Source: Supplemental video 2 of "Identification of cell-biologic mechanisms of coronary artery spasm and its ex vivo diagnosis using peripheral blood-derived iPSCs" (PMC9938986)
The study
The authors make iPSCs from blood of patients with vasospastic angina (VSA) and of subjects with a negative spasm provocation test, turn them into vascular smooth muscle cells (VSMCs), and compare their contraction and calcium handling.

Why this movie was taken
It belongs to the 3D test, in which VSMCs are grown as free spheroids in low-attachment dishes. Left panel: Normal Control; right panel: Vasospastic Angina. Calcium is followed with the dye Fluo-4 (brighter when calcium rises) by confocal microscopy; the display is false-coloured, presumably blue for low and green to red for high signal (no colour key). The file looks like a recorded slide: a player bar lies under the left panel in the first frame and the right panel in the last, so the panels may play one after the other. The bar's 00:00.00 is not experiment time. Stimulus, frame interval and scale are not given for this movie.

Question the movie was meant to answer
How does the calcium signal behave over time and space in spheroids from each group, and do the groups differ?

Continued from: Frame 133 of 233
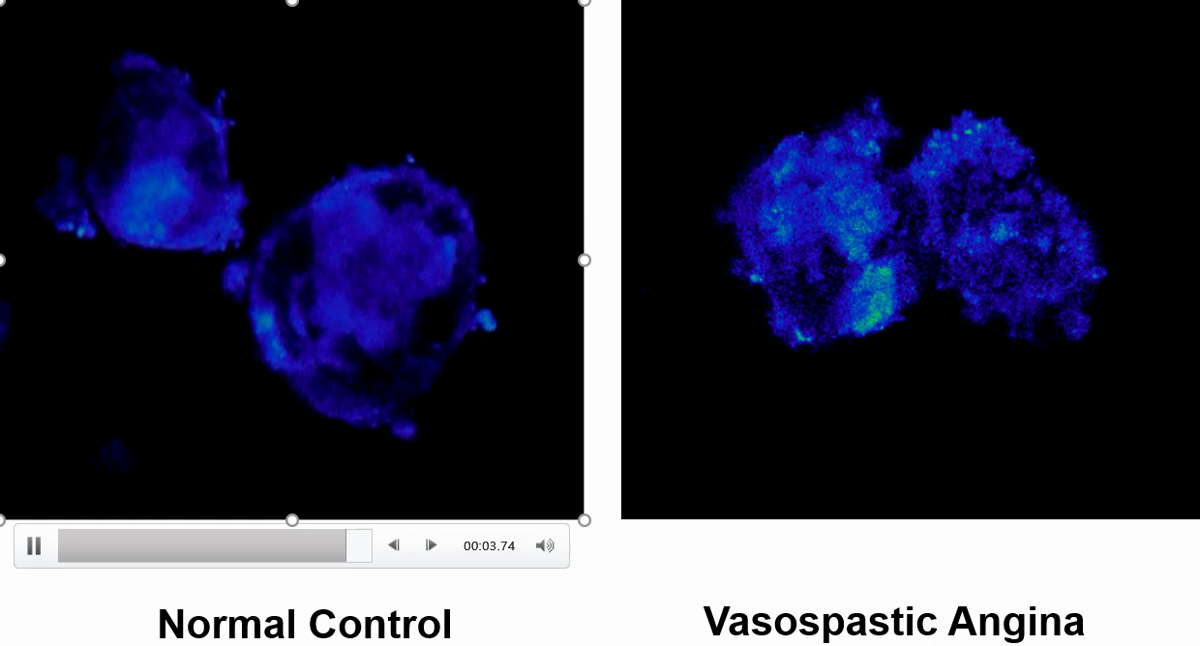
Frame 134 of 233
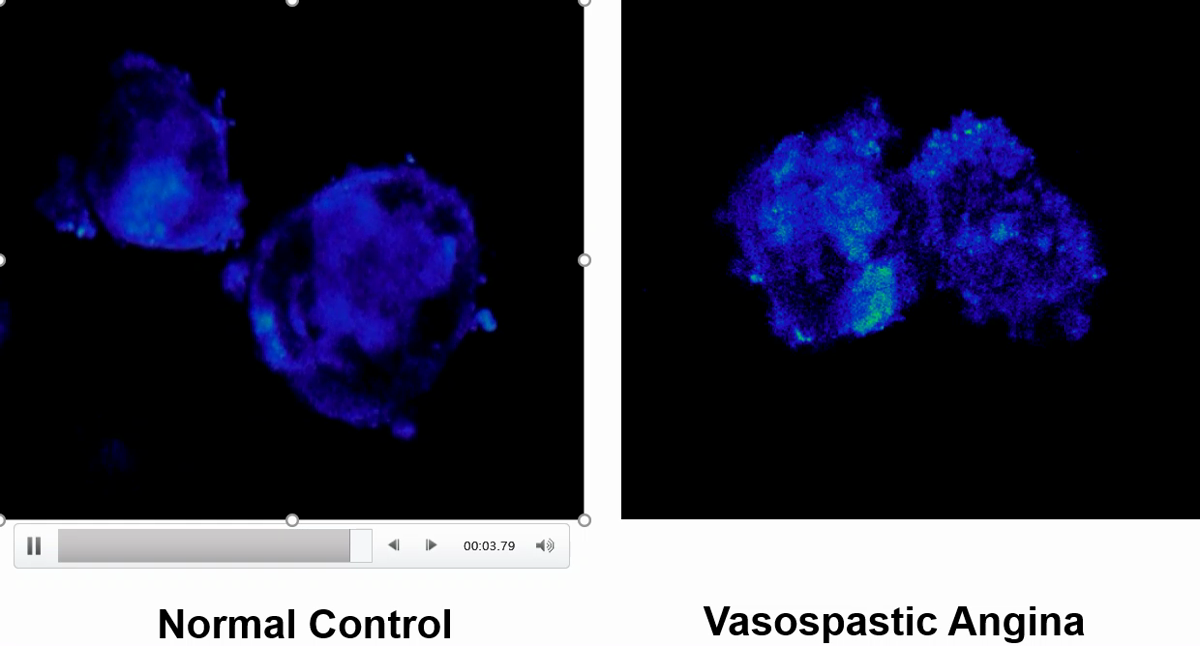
The control spheroids add no new evidence over this single-frame step, because the movie is still showing the same recorded image. Each control image is held for about three to four movie frames, so the unchanged signal cannot be read as quiescence.

The held image does confirm the state after the last flash. The lower-rim cells that fired are at the dim level of their surroundings, so their transient has ended; SERCA and membrane pumps would normally do this. The bright rim cells facing the smaller spheroid and that spheroid's brighter core remain lit. The patient image remains frozen, so the groups still cannot be compared.

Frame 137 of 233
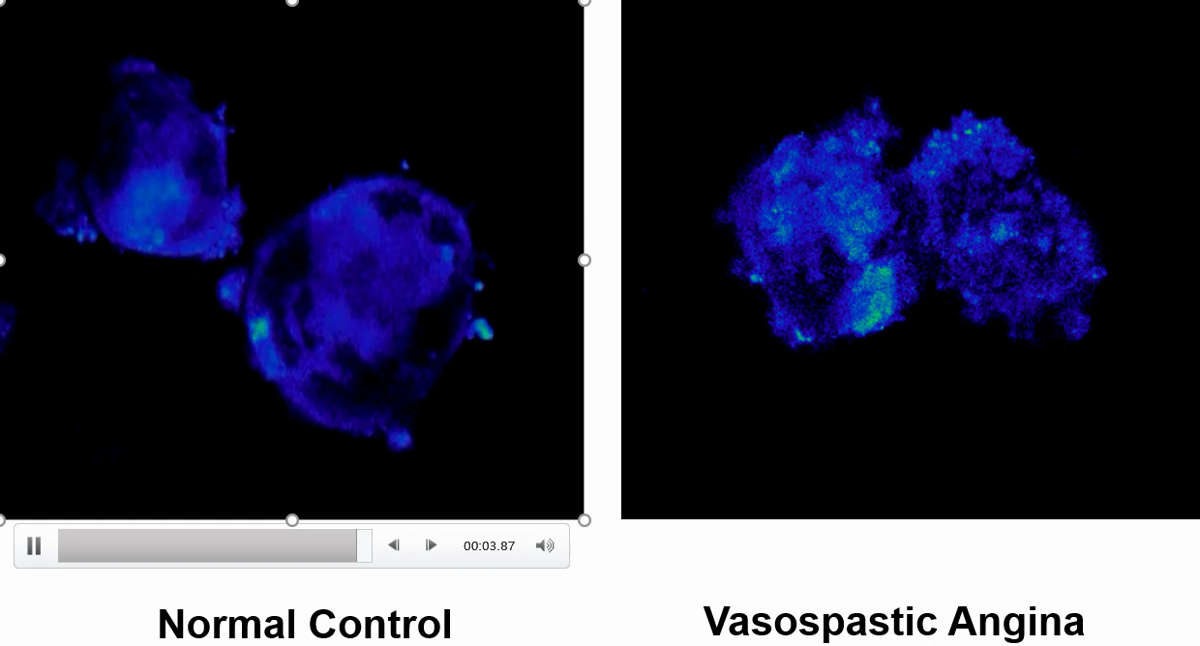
Both control spheroids are displaced in the same direction, the larger one further, and several unconnected cells change Fluo-4 signal along with that movement. The upper and lower edges of the larger spheroid and the body on its lower rim move by similar amounts and its width is kept, so its smooth muscle cells again show no net shortening. A push from fluid or the stage remains the likely cause.

The bright rim cell facing the smaller spheroid, the small body attached just above it and the far-side bodies all brighten, while the inner far-side patch shrinks to a small spot and a faint loose body disappears. Channel opening or store release could raise calcium in any one of these cells, but opposite changes in separated structures during a shift fit a new optical section better.

Both cores stay nearly unchanged and no wave spreads inward from the brighter rim, so nothing here suggests coordinated calcium release. The patient image remains frozen.

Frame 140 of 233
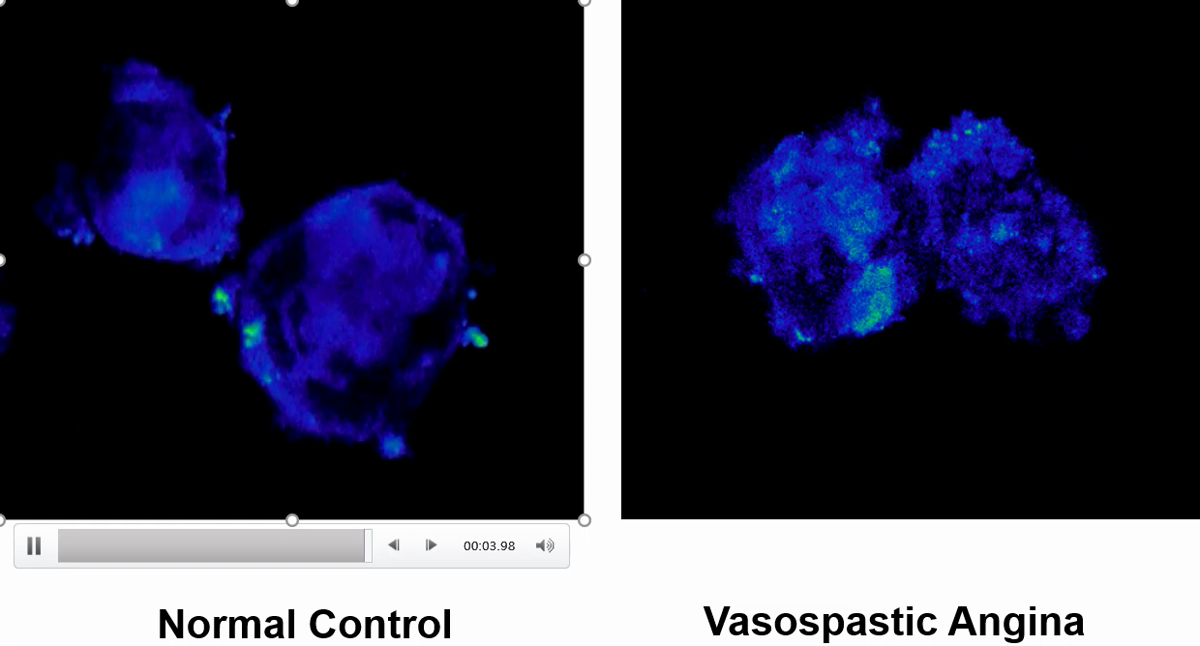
The small body attached to the facing rim of the larger control spheroid shows a sharp rise in Fluo-4 signal, and the rim cell beside it and part of the rim below brighten more modestly. If this is calcium, these peripheral cells may be releasing stores or opening membrane channels. However, everything changes in one step as the larger spheroid moves toward its neighbour and downward, its outline becomes more angular and a loose body above it disappears. A new optical section therefore remains likely, although the facing body's rise is larger than its neighbours' and a real transient is possible.

The larger spheroid's overall width is nearly unchanged, so the angular outline is not convincing evidence of actomyosin contraction. In the smaller spheroid, a band of cells in the upper cap regains modest signal near where the cap went dark early on, while its core dims slightly. The spheroid moves in the same step, so this return cannot separate a new calcium rise from a change of focus. No wave enters either core, and the patient image remains frozen.

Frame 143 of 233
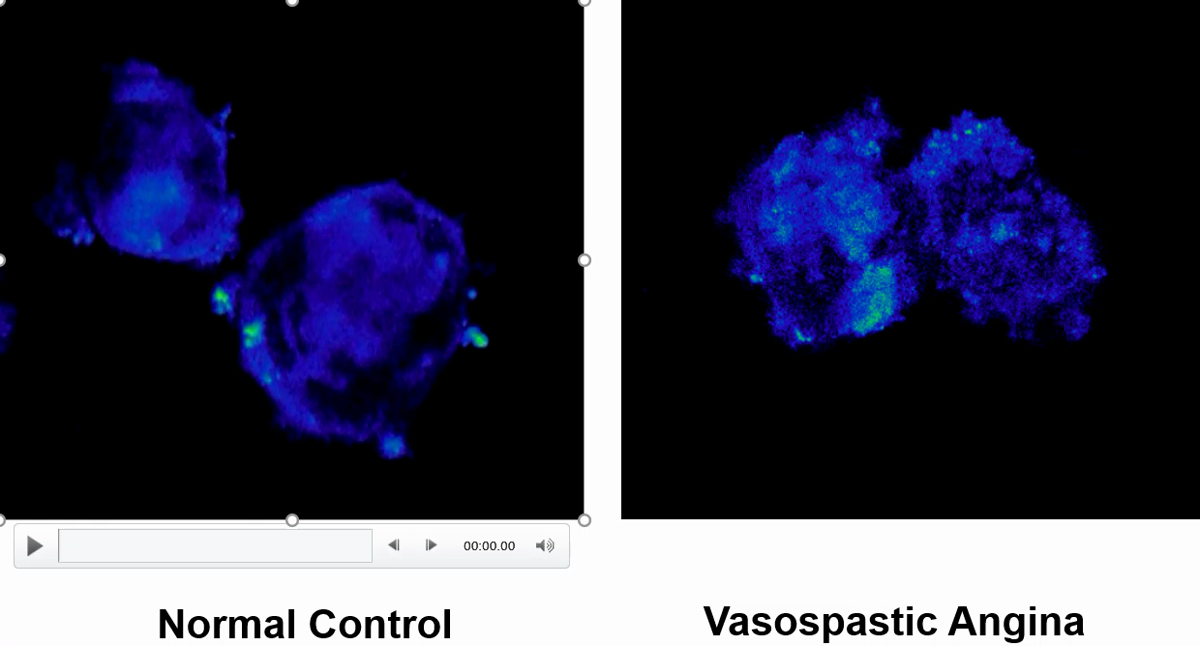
The control spheroids show no change in calcium or shape, and their recording ends here: the player has stopped and reset, with the last image held on screen. The facing-rim body and the rim cell beside it keep their raised Fluo-4 signal, but the record stops too soon to show whether it would fall as a transient or persist. That rise therefore stays unresolved between calcium release and a new optical section.

Across the whole control record, the best-supported activity is two brief flashes in single rim cells or small patches, each covering about 2% of the spheroid's section. The far-side strip is a probable third, and the cap's early loss and weak return may be another. None spreads to neighbours or visibly shortens the spheroid. These smooth muscle cells probably keep calcium low through SERCA and membrane pumps, with occasional uncoordinated release or entry, though dense cores may hide activity by loading poorly. With no known stimulus or frame interval, this cannot be called a response or a rate. The patient image remains frozen, so the comparison still waits.

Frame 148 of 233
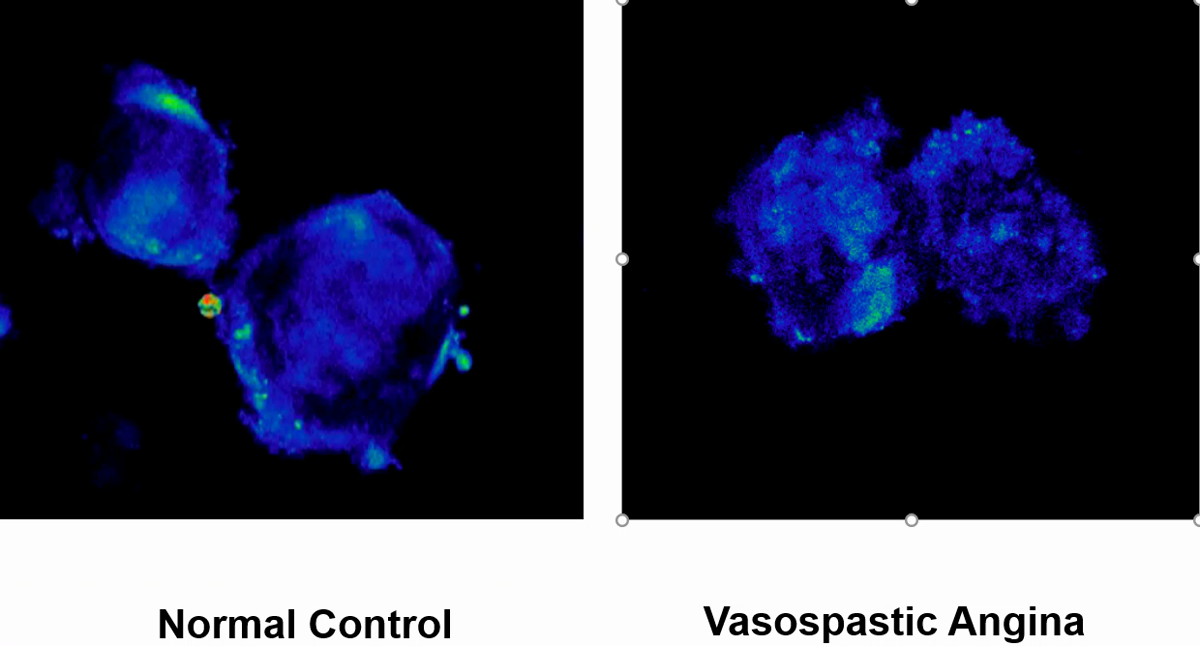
The control cells have probably not made a new calcium rise here. Their panel seems to have returned to its opening image as the patient panel was selected: the smaller spheroid's bright cap, the larger one's far-side strip, the intensely bright small body and the faint loose bodies all reappear together as they were at the start.

This puts the start and end of the control record side by side. The larger spheroid has nearly the same width in both, so its smooth muscle cells show no net shortening. Fluo-4 signal is somewhat lower at the end in the core and parts of the rim. Slow calcium clearance, some bleaching or a different optical section could each explain that.

The facing-rim body that brightened late sits almost where the overloaded body began, so it is probably that same body returning to focus, which weakens my suggestion of a real transient there. The patient spheroids are still frozen.

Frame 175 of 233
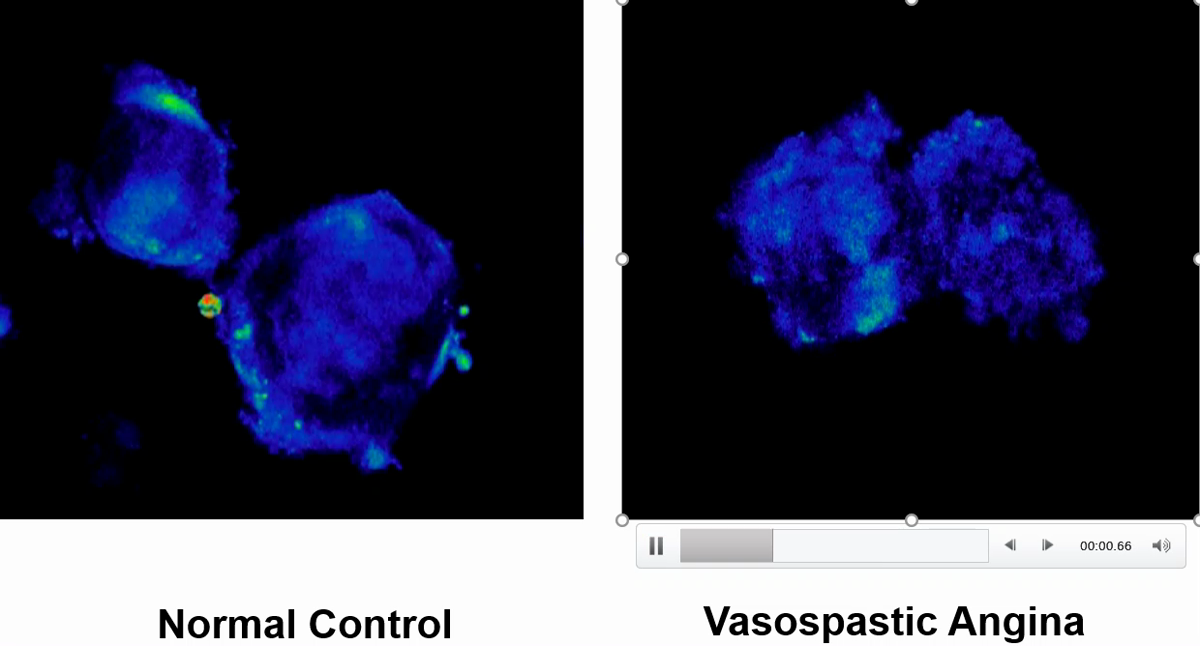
The patient spheroids are now playing, and after a quiet start their smooth muscle cells fire a cluster of local calcium transients. A patch inside one spheroid, near the contact, lights first together with the far rim of its neighbour, the spheroid that carries the steadily bright group. Next the edge facing the contact lights, strongest at its lower end, and a small spot in the cleft flares and then decays over several images. A patch inside the bright-group spheroid follows, and the first patch fires a second time before most signal falls back. The largest patches cover about 4-6% of a spheroid's section. Store release or channel entry could raise the calcium, with SERCA and membrane pumps ending it.

The spheroids move by less than 1% of their width, so focus explains these rises poorly. The first patch and the adjoining edge light in succession, which hints at local spread, but no wave crosses a whole spheroid. The bright group itself stays lit and only slightly dimmer, suiting sustained calcium or heavier dye loading.

No contraction is visible. A bright loose body crosses below the spheroids just as the activity starts, so a disturbance or an added agent cannot be excluded. The control panel is now a still.

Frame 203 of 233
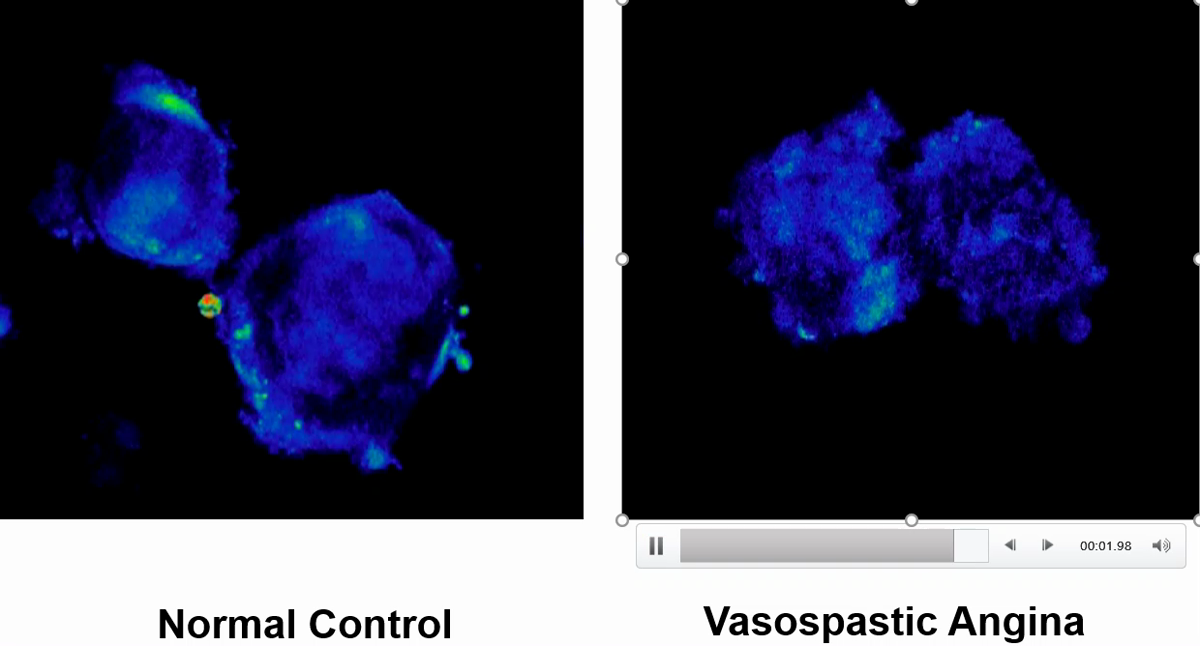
The patient smooth muscle cells continue with several local calcium rises, then become mostly quiet. The facing edge that fired earlier lights again, with part of the adjoining interior, and the signal narrows to the lower end of that edge before fading. Immediately afterwards a protruding lobe of the bright-group spheroid gives the strongest patch of the clip: its Fluo-4 signal more than doubles across about 5% of the section and is gone in the next image. The interior patch of that spheroid that lit earlier then brightens again, and once more at the end.

These returns at the same places suggest that certain cells release and refill their stores repeatedly. In other arteries, such spontaneous oscillations depend on sarcoplasmic reticulum release (PMC2638024). The spheroids stay almost still, so a change of optical section is an unlikely cause. The lobe's rise does not pass to the rest of its spheroid, and no wave crosses the contact.

The gap beside the facing edge looks dark afterwards only because the edge returns to its low level from the start of the clip; it does not show local shortening. Neither spheroid shortens as a whole. A body on the far lower edge becomes slightly rounder and clearer, perhaps a loosely attached cell coming into focus.

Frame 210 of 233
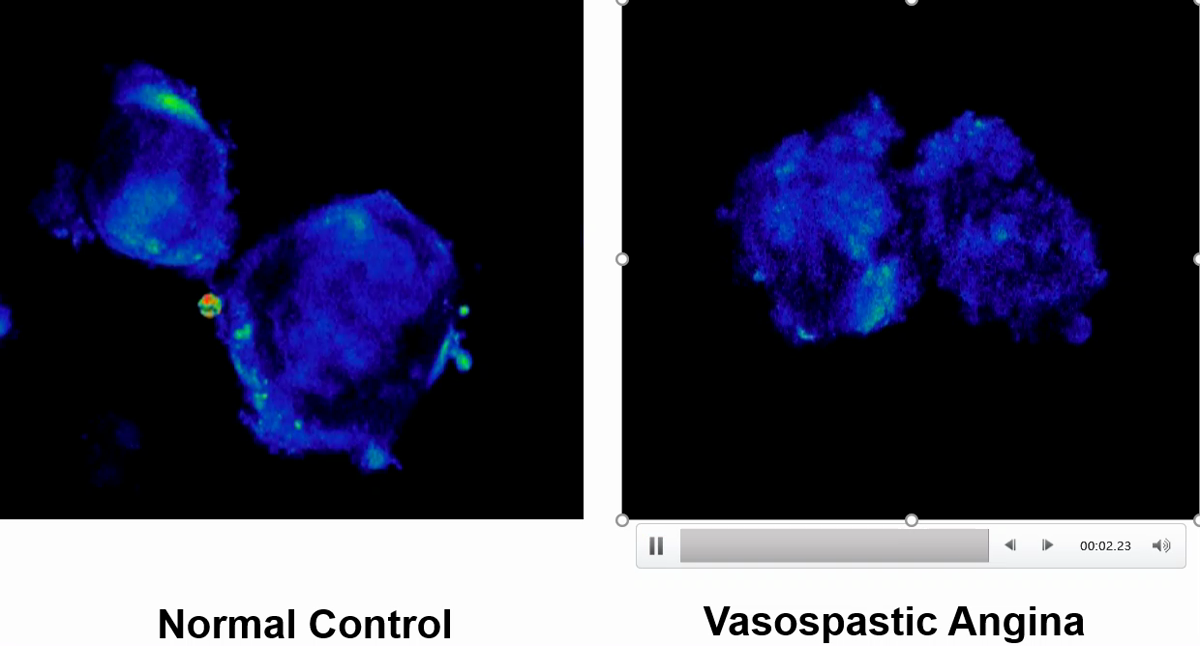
The patient smooth muscle cells return to low, nearly steady calcium as their clip reaches its end, with no large new transient and no wave. The interior patch that was lit at the start of this interval is dark in the next recorded image, so its rise was as brief as the earlier ones. The bright group near the contact keeps its Fluo-4 signal and shape, as does the small bright spot on that spheroid's lower edge, so sustained calcium or heavier dye loading still explains them better than cycles of store release and reuptake. The facing edge stays at its resting level. The rounded body on the far lower edge keeps its shape, so it is more likely an attached cell than a growing bleb.

Across their whole clip the patient spheroids show about ten local rises at six or so places, some of them firing two to four times and most of them early. Controls gave two clear flashes and one or two possible ones. In these two recordings the patient cells are therefore visibly more active, although neither group shortens as a whole. With stimulus and timing unknown, and only two spheroids per group, this does not establish a difference between patients and controls in general.

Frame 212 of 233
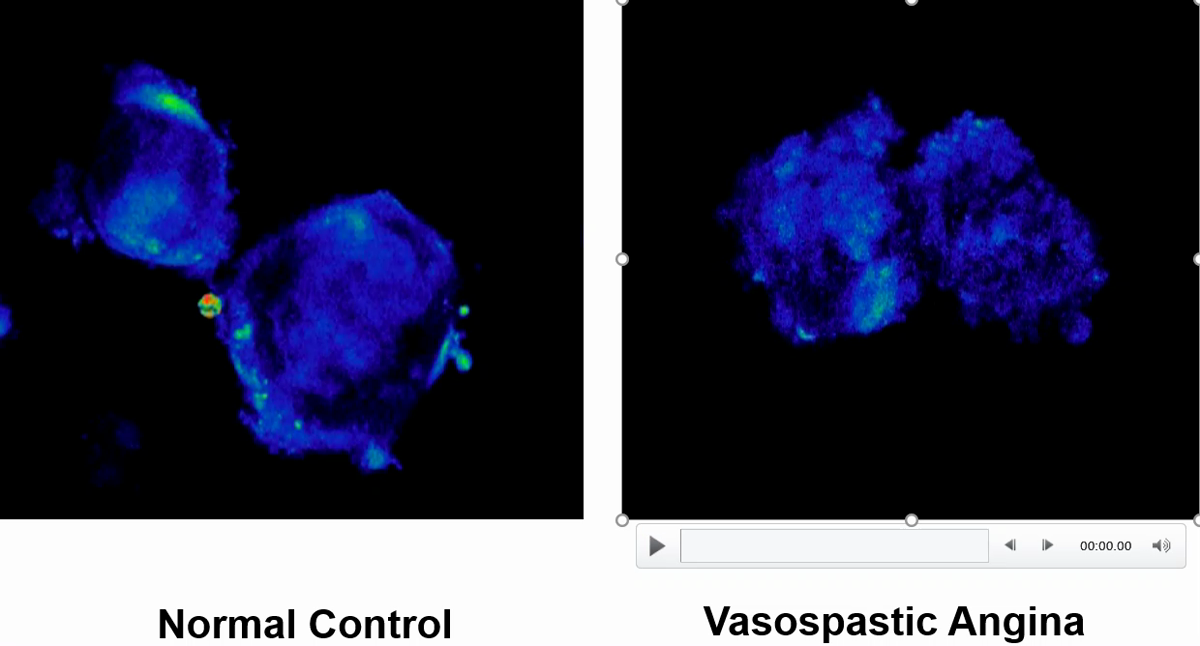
The patient smooth muscle cells show no new calcium rise or shortening in this last step, and their clip ends here with the final image held on screen. The bright group near the contact and the spot on that spheroid's lower edge keep their Fluo-4 signal. Slight fluctuations elsewhere along the edges are no larger than the speckle. The facing edge that fired twice earlier stays dim, so it did not fire again before the record stopped. Low calcium held by SERCA and membrane pumps would fit this, though so short a step is weak evidence.

The patient clip played for about half as many movie frames as the control clip, but it shows a similar number of different recorded images, roughly 37 against 35. Fewer images therefore do not explain the controls' fewer flashes. If the two recordings used different real intervals, however, the counts still cannot be turned into rates. Neither record shows a wave crossing a spheroid or clear whole-spheroid contraction.

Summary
Smooth muscle cells contract when calcium entering through channels or released from stores activates myosin through calmodulin and myosin light chain kinase; SERCA and membrane pumps then lower it. The panels play one after the other, so the times are movie frames, not experiment time. Control cells, playing from about frame 20 and stopped by frame 143, mostly hold low, steady Fluo-4 signal. Small rim patches of the larger spheroid flash at frames 76–79 and 126–128 with almost no movement, and a far-side strip probably does so at 58–61. The smaller spheroid's cap goes dark at frame 21 and weakly relights at 26–28. Many other control changes coincide with whole-spheroid displacement (frames 62–72, 86, 105, 137–140) and probably reflect new optical sections. Patient cells, playing from about frame 158 and stopped by frame 212, stay almost still but fire repeated local transients. Patches inside both spheroids, a far rim, a cleft spot and the facing edge light in frames 167–173. The facing edge fires again at 180–184, a protruding lobe flares at 186–187, and one interior patch lights again at 188 and 203. No wave crosses a whole spheroid, and none clearly contracts. The core of the larger control spheroid dims steadily, from bleaching, slow calcium clearance or focus change.

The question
The movie answers partly. In both groups calcium is uneven and mostly low, with brief rises confined to patches. In these recordings the patient spheroids are more active: about ten local rises at six or so places (frames 167–203), several repeated, in patches of up to 4–6% of a spheroid's section. Controls show two clear flashes (frames 76 and 126) of about 2%, plus one or two possible ones. Both clips contain a similar number of distinct images (about 35 and 37), so fewer images do not explain the gap. The direction agrees with the companion movie of single cells, where the patient cell brightens strongly and then rises again, while the control cell rises slightly and fades. It is still not proof of a group difference. Stimulus, frame intervals, dye loading and display scaling are unknown, only two spheroids per panel are shown, and control movement could hide or mimic events. The onset of patient activity also coincides with a loose bright body crossing the field (frames 165–170), so an added agent or disturbance is possible.

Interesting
1. Patient activity recurs at the same places, and the facing edge and adjoining interior light in succession (frames 167–172, 181–184). Cells there may cycle their stores and pass calcium locally, or several cells may fire independently. In intact arteries, unsynchronised waves in single muscle cells add up to steady tone (PMC3567057), so local firing could still matter for spasm. Confidence is high for recurrence, low for spread. Fast volumetric imaging with gap-junction, IP3-receptor and ryanodine-receptor blockers would test this.

2. Calcium rises without visible shortening in either group. The rises may be too small or too local, or the contraction too slight to see. Contraction also depends on Rho-kinase, whose enhanced activity is linked to hypercontractile muscle in vasospastic angina (PMC9409871), and Fluo-4 does not report it. Measuring phosphorylated myosin and spheroid force alongside calcium, with a Rho-kinase inhibitor, would separate these.

3. Control spheroids look compact, with a distinct rim and dark gaps around a core, whereas the patient pair is ragged and granular (frames 1, 133, 212). Adhesion, matrix, survival or compaction could differ, but the optical plane or spheroid age could explain it, so a disease link is very uncertain. Blinded sections of many age-matched spheroids would help.

4. One patient cell group near the contact stays bright from frame 158 to 212, apart from the transients. It may hold more calcium, be a different cell state, or simply contain more dye. A ratiometric sensor and later marker staining could separate these.

